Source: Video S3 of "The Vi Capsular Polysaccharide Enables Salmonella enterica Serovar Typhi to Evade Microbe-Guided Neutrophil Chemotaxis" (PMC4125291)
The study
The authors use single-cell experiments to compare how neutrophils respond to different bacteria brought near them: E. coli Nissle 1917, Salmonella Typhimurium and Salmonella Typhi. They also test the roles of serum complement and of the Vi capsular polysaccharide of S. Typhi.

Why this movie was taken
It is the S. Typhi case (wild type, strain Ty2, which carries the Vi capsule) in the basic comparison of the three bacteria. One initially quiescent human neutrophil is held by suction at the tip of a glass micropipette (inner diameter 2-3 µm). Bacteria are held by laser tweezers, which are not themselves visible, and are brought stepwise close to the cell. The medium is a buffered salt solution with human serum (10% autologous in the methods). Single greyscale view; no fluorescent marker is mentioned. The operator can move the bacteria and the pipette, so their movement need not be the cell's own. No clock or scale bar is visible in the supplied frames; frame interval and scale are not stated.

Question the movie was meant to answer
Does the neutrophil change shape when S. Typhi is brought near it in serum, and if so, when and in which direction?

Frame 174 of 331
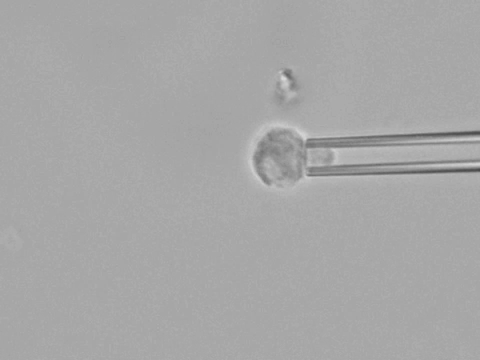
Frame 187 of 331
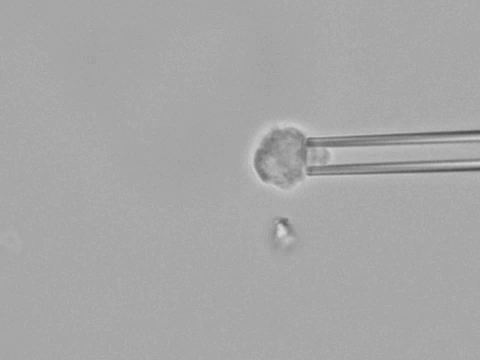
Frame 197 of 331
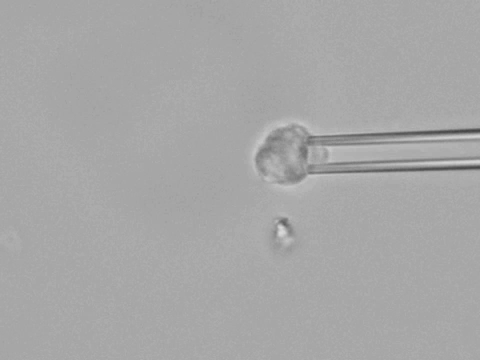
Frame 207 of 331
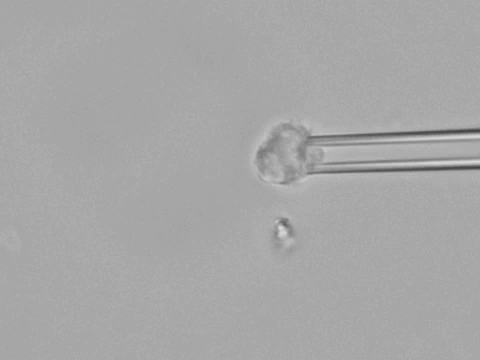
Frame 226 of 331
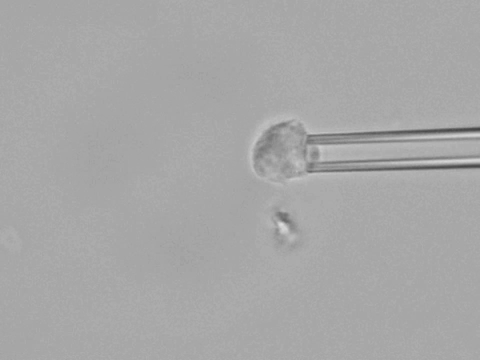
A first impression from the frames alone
Second cylinder retraction begins after a long plateau, soon after the bacterial target grew. Seen: the first retraction (frames 1 to about 67) is fastest at the start and slows, as expected of passive recovery from handling or a suction change. The cylinder then stays near half its starting length for roughly 100 frames. It is still at plateau length at 161-170, looks slightly shorter at 174, is clearly shorter by 180-187, and falls to about half the plateau length by 226. That onset is earlier than my summary's 187. It falls within about 10-25 frames of the target becoming larger (between 151 and 161) and while the bacteria are being carried around the cell. Inference: a delayed, non-directional rise in cortical tension triggered by a larger dose, so that the neutrophil detects encapsulated S. Typhi mechanically without building a front. A change in suction would look the same.

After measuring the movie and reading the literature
Neutrophil slips out of pipette, cause unproven
In one movie a white blood cell held by suction near typhoid bacteria drew most of its tongue out of the pipette shortly after more bacteria were added, but in a control movie with heat-treated serum another cell also drew its tongue out, starting before its bacterial target grew, so the cause is unknown.

No cause can be tested here: there is no pressure record, sham trap move, bacteria-free cell held equally long, or second human cell with capsulated S. Typhi. What follows separates what is seen from what is guessed.

A resting neutrophil held at a pipette behaves like a drop under tension: suction draws a tongue into the glass, which shortens if the cortex tightens or if suction falls (established knowledge; principle in PMC8964576). The first reader saw the tongue shorten a second time soon after the bacterial target grew, and proposed a mechanical, non-directional response.

Seen, in one cell: on a drift-corrected kymograph the tongue falls from 58 to 31 px by frame 50, stays flat (28.3 px, s.d. 0.4, frames 110-157), begins to shorten at frame 172 (fits allow 170-175) and reaches 12 px by about 220. Focus steps lie inside this window, but the edge stays continuous and frames viewed by eye agree. The target grows between frames 157 and 158, a lag of about 15 frames, perhaps 35 s (inference from Figure 1C stamps). Bacteria are carried round the cell only after frame 175. After a minimum near 289 the tongue partly regrows.

The proposed cause is not established. Shortening after an added dose repeats in 0 of 5 other movies. Of three with a measurable tongue, S5 is the closest control: in heat-inactivated serum a round cell's tongue shortens from about 45 to 32 px between frames 105 and 141, then to about 20 px, starting while its target is single. It is imperfect: bacteria were present and had recently been moved, and the pipette jumped at about 128. S4 lengthens, and S2, chasing S. Typhimurium, fluctuates and lengthens. S6 and S7 have almost no tongue. Tongues in this rig thus move either way, and activation does not reliably shorten them. Suction was set by movable reservoirs.

Against my reading, that suction or dose-independent stiffening is likelier, stands the flat plateau and sharp onset, which slow drift does not predict; no suction step was seen directly either. The cell was already roughened before the dose change (by eye), which favours dose-independent activation.

The paper does not remark on this, though Figure 1C shows the larger target and the shorter tongue. The nearest opened paper, PMC4466529, measured rising cortical tension during phagocytosis in a similar assay. A tension rise without contact would be new, but is untested. The movement is real; its cause is undetermined and probably ordinary. Repeats at logged, fixed suction with sham additions would decide.

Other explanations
(1) Non-directional rise of cortical tension triggered by the larger bacterial dose (about 15 %). For: enlargement at 157/158, onset 172; fresh human serum; neutrophil cortical tension rises on phagocytic contact (PMC4466529). Against: 1 event, 0 of 5 repeats, no pressure record; S5 shortened with no prior growth of its target; the vigorously responding S2 cell lengthened its tongue, although suction may have been raised there. (2) Spontaneous or handling-related stiffening or activation independent of the added dose (about 30 %). For: the cell is roughened by about frame 105-130, before the dose change; shortening creeps on to about 289; the S5 cell shortened too. Against: sharp onset after a flat plateau; roughness was judged by eye, because the outline measurement failed. (3) Focus, drift or tracking artefact (about 5 %). Against: continuous edge, tip drift subtracted, agreement by eye. For: focus steps at 174/175 and 188-197 fall within the fall. The late re-lengthening (289 to 321) fits a rise of suction or a relaxation of tension equally well.

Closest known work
PMC4466529 (opened by passages), the nearest: pipette assay on initially quiescent human neutrophils with reservoir-controlled suction; measures cortical tension rising as Coccidioides is pulled in, with pressure monitored. Same: a pipette-held neutrophil's tension tracks its response. Differs: contact and phagocytosis, fungal target, pressure recorded. What would be new is only a tension rise without contact and without a pseudopod, which is untested here. PMC8964576 (opened by passages): review giving the tongue-length principle of cortical tension measurement; no such event. PMC8544890 (not opened; search opening only): Salmonella Typhimurium outer-membrane mutants alter neutrophil chemokinesis but not chemotaxis; no tension measure. PMC4900667 (not opened; search opening only): membrane tension limits actin assembly in neutrophils; different assay.

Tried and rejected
Outermost-threshold edge detector and its change-point fit (frame 112): edge detection failed at focus steps, replaced by continuous ridge tracking. Cell outline area and solidity: contaminated by halo, focus and merging with the bacteria, not used. First S5 kymographs followed the wrong line after the pipette jump near frame 128; replaced by re-seeded tracking checked against crops. In S4 the tracker sits inside the visible edge before about frame 165, so its early lengths and total gain are overstated or unreliable; only direction and final length are used. In S3 frames 24-35 the edge jumps about 3 px at a focus step, outside the claimed window.

